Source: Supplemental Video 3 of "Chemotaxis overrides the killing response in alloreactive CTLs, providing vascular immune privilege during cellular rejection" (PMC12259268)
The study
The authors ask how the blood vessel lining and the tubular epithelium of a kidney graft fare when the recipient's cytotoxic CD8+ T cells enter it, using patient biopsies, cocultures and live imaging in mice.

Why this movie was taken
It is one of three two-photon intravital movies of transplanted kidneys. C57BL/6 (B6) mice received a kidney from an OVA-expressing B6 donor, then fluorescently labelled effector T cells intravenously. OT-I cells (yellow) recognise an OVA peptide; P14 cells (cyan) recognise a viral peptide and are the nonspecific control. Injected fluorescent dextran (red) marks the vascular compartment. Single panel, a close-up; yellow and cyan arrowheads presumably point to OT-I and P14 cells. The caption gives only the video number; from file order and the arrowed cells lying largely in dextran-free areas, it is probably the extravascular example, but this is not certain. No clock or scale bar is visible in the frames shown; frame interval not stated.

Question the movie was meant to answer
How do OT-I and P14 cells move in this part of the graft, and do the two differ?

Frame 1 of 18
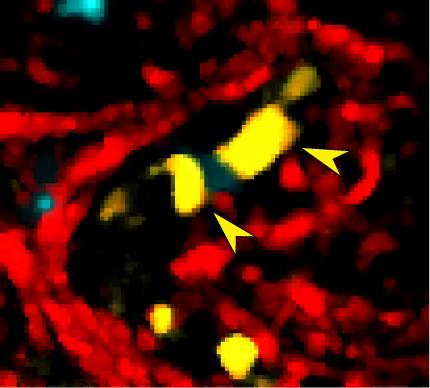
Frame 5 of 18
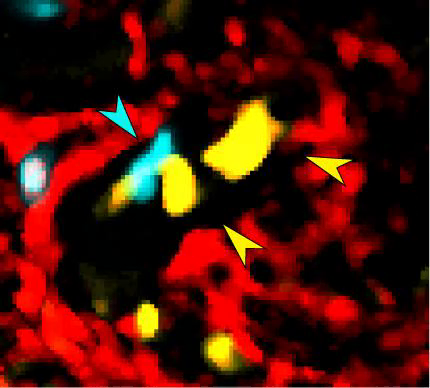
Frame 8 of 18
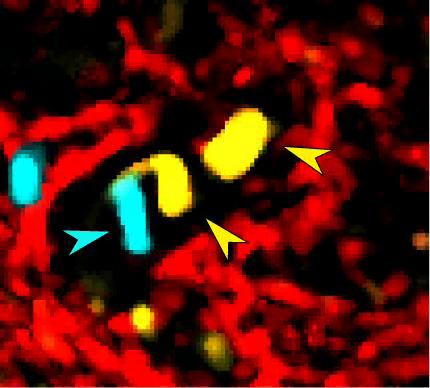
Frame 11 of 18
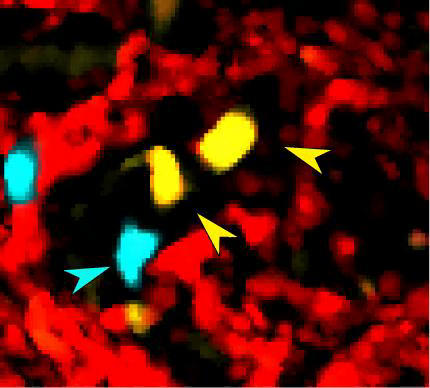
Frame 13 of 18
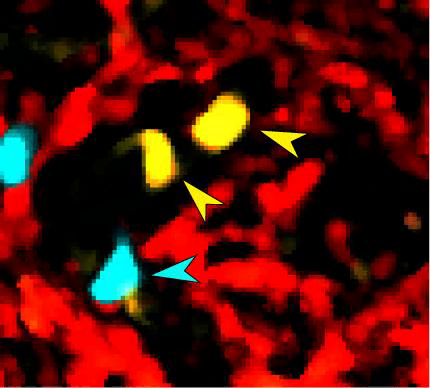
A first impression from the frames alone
A nonspecific P14 cell leaves the same narrow gap in which two OT-I cells stay anchored. Seen: the P14 cell begins between the two OT-I cells, passes the nearer one, turns, and travels about three cell lengths net. The OT-I pair moves almost only with the tissue. Known: T cell receptor engagement often slows or arrests effector cells. Inference: because the cells share one space, this is a better matched comparison than cells in separate regions. It makes a simple lack of room an unlikely cause of the OT-I arrest and fits antigen-dependent retention. It is still one mobile cell against two retained cells, and one vessel-associated P14 cell is also stationary.

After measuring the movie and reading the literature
Bystander T cell passes two parked ones
In a transplanted mouse kidney, one killer T cell that does not recognise the graft moves past two graft-specific killer T cells that stay put, a single example of a difference the authors already measured and illustrated with this very cell.

What would prove the cause cannot be tested here: there is no OVA-free graft, no MHC block, no calcium signal and no depth information. What can be seen is one event. A control P14 cell travels past two graft-specific OT-I cells that stay put in a dextran-free patch of a transplanted kidney. Corrected for drift, the P14 cell moves 182 pixels net, about two and a half to three cell lengths; the OT-I cells move about 14 each, and an automatic linker agrees.

The count is small and partly unfavourable. In this movie 1 of 2 tracked P14 cells moves, against 0 of 4 OT-I objects, two of which are small and may be fragments. The second P14 cell, beside a vessel, is as still as the OT-I cells. In Video 2, a vascular example, both tracked OT-I cells moved and 3 of 7 P14 cells moved as far. Being P14 does not by itself mean moving, nor OT-I staying.

The first reading needs correcting. The P14 cell does not start in the gap: Figure 3C shows it earlier on the far side of the pair. 'Same narrow gap' is unproven, because the colours overlap during the pass and the P14 cell enters dim, as a cell at another depth would. The focal plane changes, so the shrinking and dimming of the OT-I cells is uninterpretable, and dying cells are not excluded. Frame 4 copies frame 3. Lack of room is therefore only weakly disfavoured.

Antigen-dependent retention remains the best explanation, at about 65%, mainly because of evidence outside this movie. The authors report P14 cells as faster and less arrested than OT-I cells, though from one cotransferred mouse and with overlapping values. In OVA kidney grafts, others found OT-I arrest to fall when dendritic cells were depleted, so the holding cell may be a dendritic cell or epithelium; neither is labelled here.

The finding is in the source. The supplement names Movie 3 as extravascular OT-I and P14 cells, and Figure 3C traces this same P14 cell, with the OT-I pair appearing in red like dextran. The only remainder is the close pass itself: one event, in projection, that illustrates the published result without extending it. Settling it would take many P14 and OT-I cells compared at the same three-dimensional sites, in grafts with and without OVA.

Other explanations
1) Cell-to-cell heterogeneity plus choice of a good example, about 25% as sole cause. For: 1 of 2 tracked P14 is still; representative clip chosen by authors. Against: the population difference in Fig 3D. Needs many cells; not testable here.
2) Retention by unlabelled host dendritic cells rather than epithelium: a version of the best explanation, about half of its weight. For: a check. Against: nothing in the movie either way.
3) Different depth or micro-niche, so not a matched space: about 40% likely to contribute, not exclusive. For: overlap, P14 entering dim, changing focus. Against: in projection all three lie in one dextran-free outline for several frames. Needs the z-stack.
4) OT-I cells dead or dying: about 8%. For: rounded bodies, tail-like pieces that vanish, and the far cell's area already down from 3238 to 2008 px by F16, before the final dimming. Against: nearby small yellow bodies fade as well, as expected with focus; display is saturated, so brightness is uninformative. No viability marker.
5) Drift or tracking artefact: under 2% for the in-plane contrast.
6) Lack of room stops OT-I: under 10%. The passing P14 speaks against it only weakly because it may have passed at another depth.

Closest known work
PMC12259268 (opened; the source): nearest. Same cell, same contrast, with population statistics. Left over: only that this P14 passes close to two parked OT-I cells, n = 1 event.
PMC4999515 (opened): OT-I effectors in OVA kidney grafts, intravital two-photon. Longer contact with H-2Kb+ than H-2Kb-negative host dendritic cells (18 vs 6 min); dendritic-cell depletion raises velocity and lowers arrest. Same antigen, cells and organ with interventions; no P14 comparison found in the passages read.
PMC4591505 (opened; review): in B6-OVA to B6 transplants, cognate antigen drives specific T cell entry and bystanders follow through Gαi-coupled chemokine receptors. Same model, about entry rather than arrest in tissue. Its primary paper (Walch 2013) was not opened: the id I tried was wrong or unavailable.
PMC5778106 (opened): effector T cells arrest more within antigen-bearing islets; MHC class II block releases CD4 cells. Same principle, other organ.
PMC7387409 (opened): no match for the words searched; not used.

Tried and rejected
Drift as the cause of the in-plane contrast: rejected. P14 starting between the pair: rejected by Fig 3C at 0'. Frame 4 as a real time point: rejected. OT-I shrinkage as biology: not accepted, because focus changes, but cell death is not excluded. Absolute speed: no scale bar readable in the movie or in my 3C zooms, so none given. Repeat in Videos 1 and 2: wrong compartment, and their tracks do not show OT-I generally still. My earlier statement that the OT-I bodies keep their form and brightness until F16 is withdrawn: the far cell's area had fallen by over a third and the display is saturated. First tracking script failed and was rerun.

